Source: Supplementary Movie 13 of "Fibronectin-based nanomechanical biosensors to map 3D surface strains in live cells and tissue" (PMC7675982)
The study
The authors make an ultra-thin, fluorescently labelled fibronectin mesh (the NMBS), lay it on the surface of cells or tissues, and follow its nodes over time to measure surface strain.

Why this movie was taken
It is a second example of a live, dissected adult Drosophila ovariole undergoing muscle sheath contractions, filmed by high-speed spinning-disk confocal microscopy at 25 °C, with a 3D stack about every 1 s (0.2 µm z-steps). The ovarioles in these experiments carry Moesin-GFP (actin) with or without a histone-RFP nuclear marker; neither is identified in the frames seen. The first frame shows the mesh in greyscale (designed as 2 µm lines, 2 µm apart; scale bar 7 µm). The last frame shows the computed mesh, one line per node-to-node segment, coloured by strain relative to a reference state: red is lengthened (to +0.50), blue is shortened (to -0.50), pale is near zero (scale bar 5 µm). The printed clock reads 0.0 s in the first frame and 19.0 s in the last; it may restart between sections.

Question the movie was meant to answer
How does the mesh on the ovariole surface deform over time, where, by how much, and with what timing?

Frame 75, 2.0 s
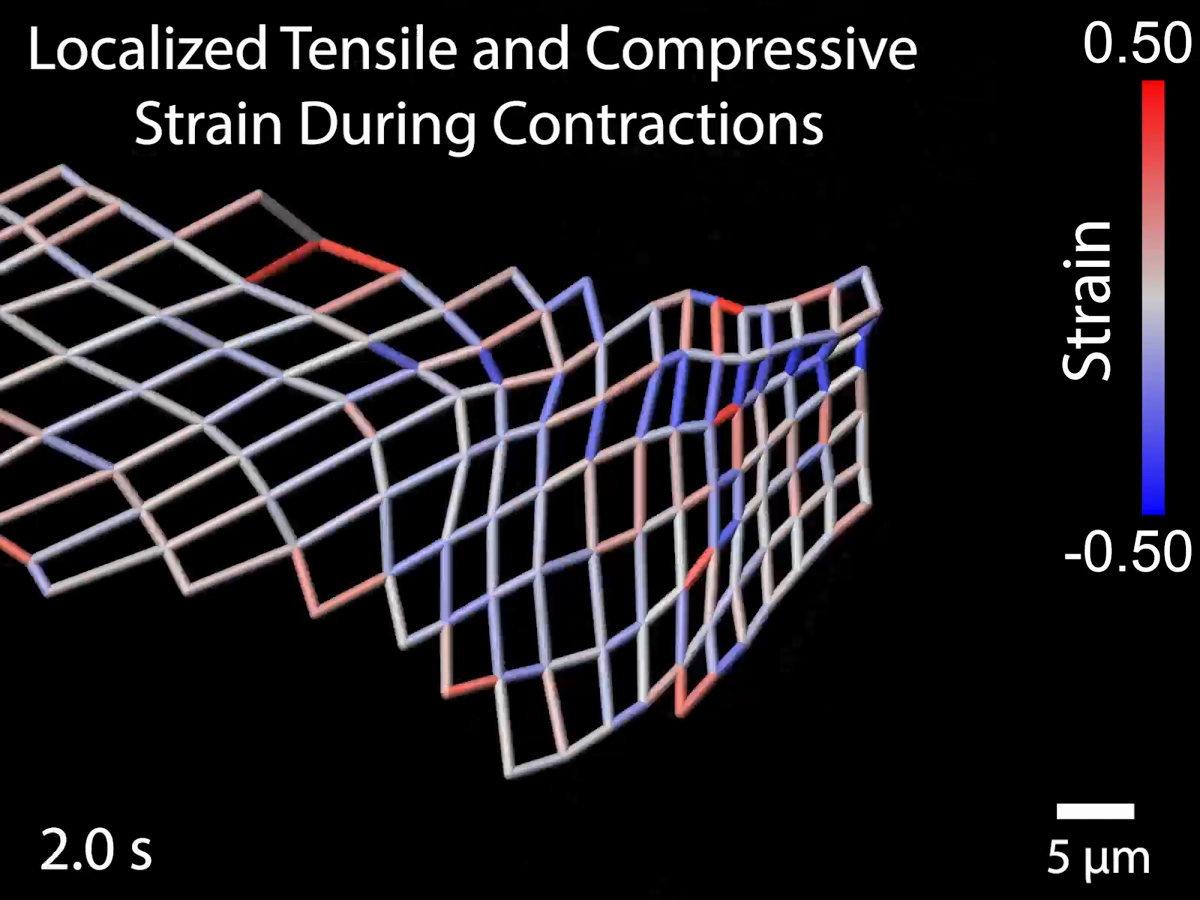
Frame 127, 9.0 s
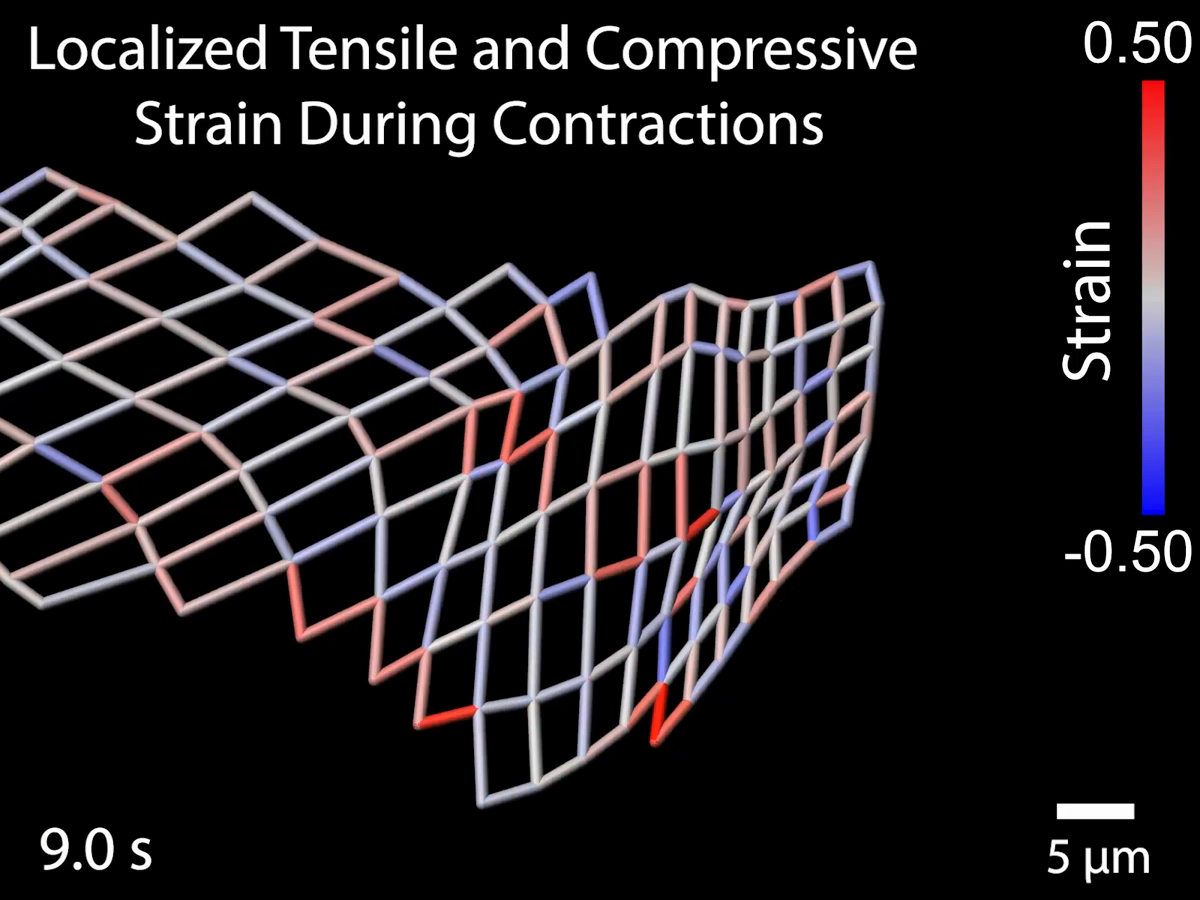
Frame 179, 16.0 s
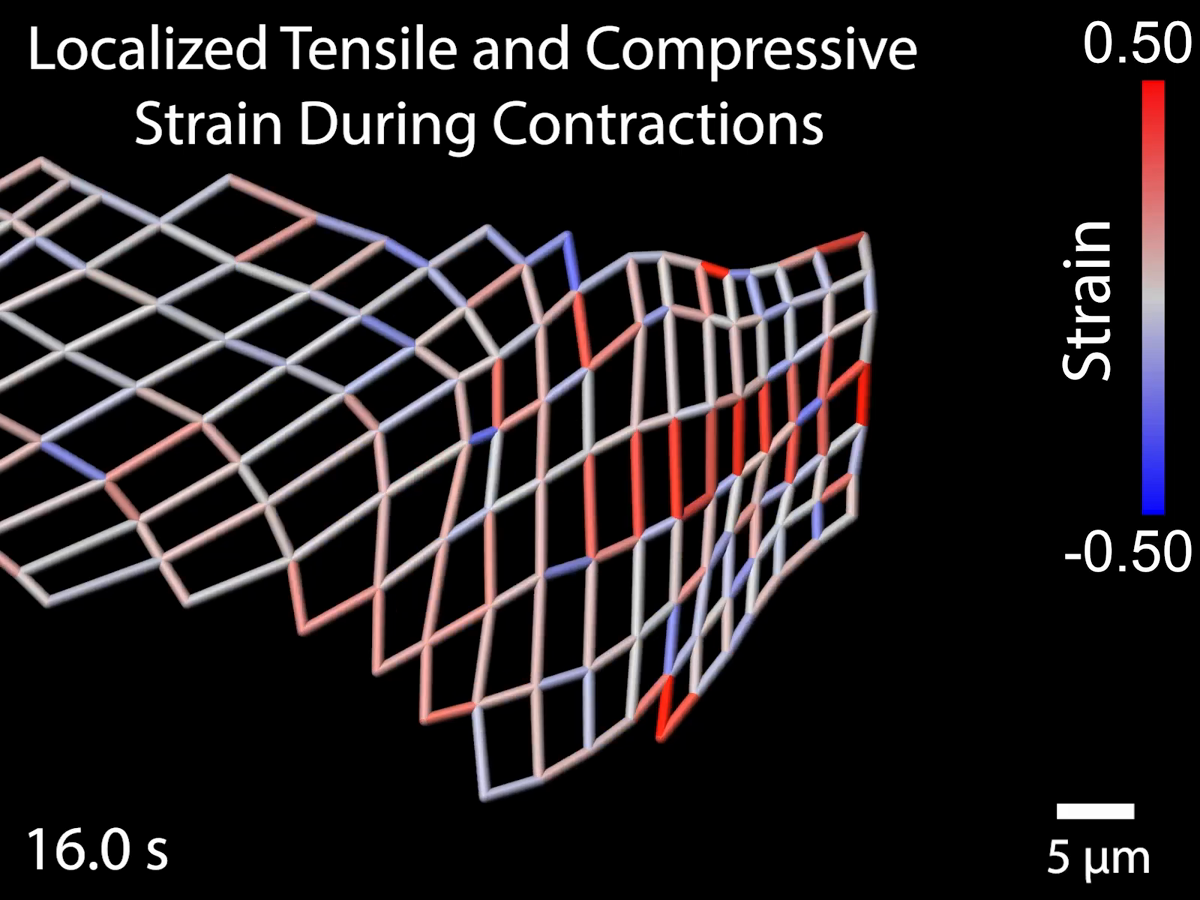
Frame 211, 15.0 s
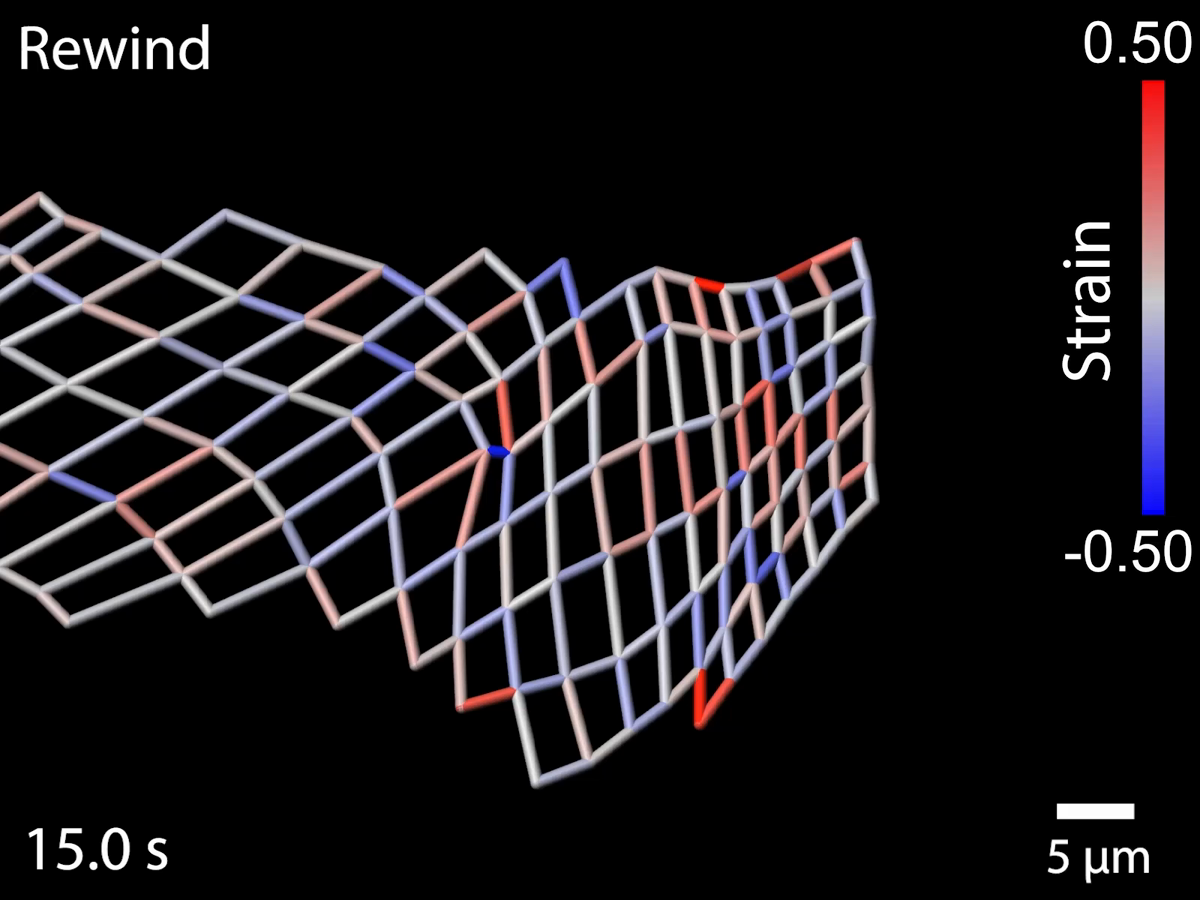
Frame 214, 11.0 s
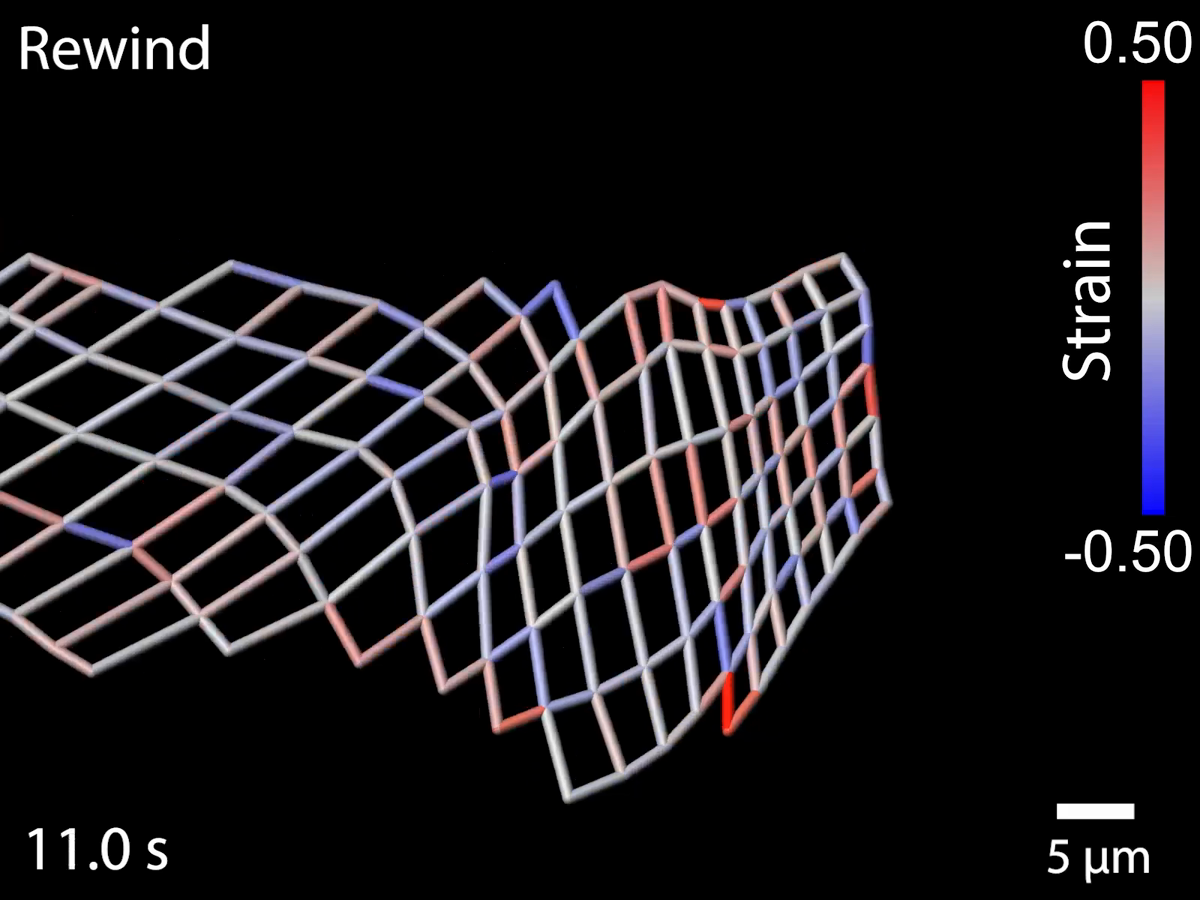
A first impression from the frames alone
The strain border may act as a sub-second clock: its position shifts from beat to beat while the apparent 4 s rhythm holds. Seen: crosswise shortening recurs at 2, 6, 10, 14 and 18 s. Its border lies near the upper margin at 2 and 6 s, in the lower half at 10 and 14 s, and is broad at 18 s. The lower side leads both outward and back. Inference: if the upper side is scanned before the lower side within each ~1 s stack, one fast tissue swing would give exactly this order. The side scanned later shows onset first and return first, and the border marks when within the stack the tissue moved. The border's migration would then mean a period slightly longer than 4 s, or an alias of a faster beat. A one-segment-wide border would mean a transition much shorter than the stack, and the broad 18 s band a slower one. A real wave crossing the sheath could give the same order, so the border is either a useful fast-timing readout or a scan artefact that sets much of the reported strain.

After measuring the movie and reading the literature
Ovariole strain bands mark a half-moved surface
In one filmed fly ovariole, the strongest strain bands lie at the border between mesh that has already shifted by about 1.6 micrometres and mesh that has not, but this border does not follow equal imaging depth, so the proposed scan-timing cause was not supported.

The proposed cause failed its main test. If the border recorded when each depth was scanned, it should follow equal depth. I rebuilt the surface from the rotating views. Depth along the opening view explains little of the border (R2 0.17), while crosswise position explains 0.78 and position plus relief 0.88. Supplementary Fig. 8a, a Z projection, looks like the opening view, so the axis is probably right. Relief is shallow, so reconstruction error remains possible. Reversing the scan or imaging one plane fast would decide; neither can be done here.

What was seen, in one ovariole over 19 stacks, is clear. The surface rests, shifts by about 1.65 um and returns. Crosswise shortening recurs in 5 of 5 named stacks. Its border lies near the upper side at 2 and 6 s, in the lower half at 10 and 14 s, and moves back up at 18 s. The lower side leads in 5 of 5 onsets and 3 of 3 fitted returns, with one shared ordering.

Most of the strongest strain belongs to that border. Crosswise spread is 0.090-0.137 in the 8 border stacks, 0.053-0.077 in 8 rest stacks, and 0.071-0.085 in the 3 nearly fully moved stacks, whose mean strain is near zero. Two of those three exceed the rest range, and the highest is close to the weakest border stack, so not all strain is border.

The clock reading is also unsupported. The border does not drift steadily, moved intervals differ in length, and the 18 s displacement border is hardly broader than the others. A faster beat is not excluded.

The cause is untested. Some within-stack timing effect is still possible (about 40%): stacks took about a second, and half a surface shifting alone is mechanically odd. A real crosswise front is almost as likely (about 35%). It would be unusual, because sheath muscle is circular and published waves run along the ovariole (PMC1526757).

The source paper plots strain in two fixed regions of this ovariole (Supplementary Fig. 8d). The upper region dips at 2 and 6 s, less at 10 s and not clearly at 14 s, which fits a border that moves away from it. The paper reads this as regional oscillation. Movie 12 was opened, but its displacement could not be scored.

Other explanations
Real crosswise front (about 35%). For: the border cuts across reconstructed equal-depth contours, the first reader's own refuting result. Against: ovariole sheath muscle is described as circular, with waves moving forwards or backwards along the ovariole, not sideways. A push from a neighbouring ovariole is possible and untested.

Undetermined or depth-reconstruction error (about 25%): surface relief is only about 0.7 um SD about a plane, so the slope matters; the best fit has lower cost than the other minima (3230 vs 4243 and 8753).

Clock with a period slightly over 4 s: against. Border centres do not drift steadily, and beats 3 and 4 include fully moved stacks while beats 1 and 2 do not.

Faster aliased beat: not excluded. Stacks show at most one border, which argues against it only if the scan reading holds.

Tracking or display error (under 5%): repeated display frames were collapsed to one per clock time; a few top-margin segments are mis-tracked in the source, but about 100 nodes move coherently.

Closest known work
PMC7675982 (opened, source): same movie data; strain bands and fixed-ROI time courses are shown. New here: displacement is two-state, the bands are largely the moving border, and the border fails an equal-depth test.

PMC1526757 (opened in passages): nearest independent paper. Ovariole sheath muscles are circular; ovarioles contract 12.5 per minute in the isolated tract and 2.9 per minute when isolated, in bursts, with waves either way along the ovariole. Here 5 onsets in 16 s are about 15 per minute within one short record. It measures no surface strain and no sideways front in the passages read.

PMC6224482 (not opened; abstract only): motion tracking in optical mapping of hearts; not a z-stack timing test. Distortion of moving samples in sequential stacks is general knowledge; no matching paper was found in three searches.

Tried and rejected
Early mesh fits fell into wrong minima and were replaced by multi-start fits. Two calls returned nothing (17, 18). Depth reconstructions rejected: 67 deg camera jump (27), 19-29 deg jumps (28, 29), diverged (31). Retained: smooth camera path, about 1 px median error (32), reproduced from four starting conditions as one solution and its mirror (39); perspective fitted near zero (39). Movie 12 flow was inconclusive (43). My first submission leaned to scan timing at 55%; lowered to 40% after Supplementary Fig. 8a supported the viewing axis used in the failed test.

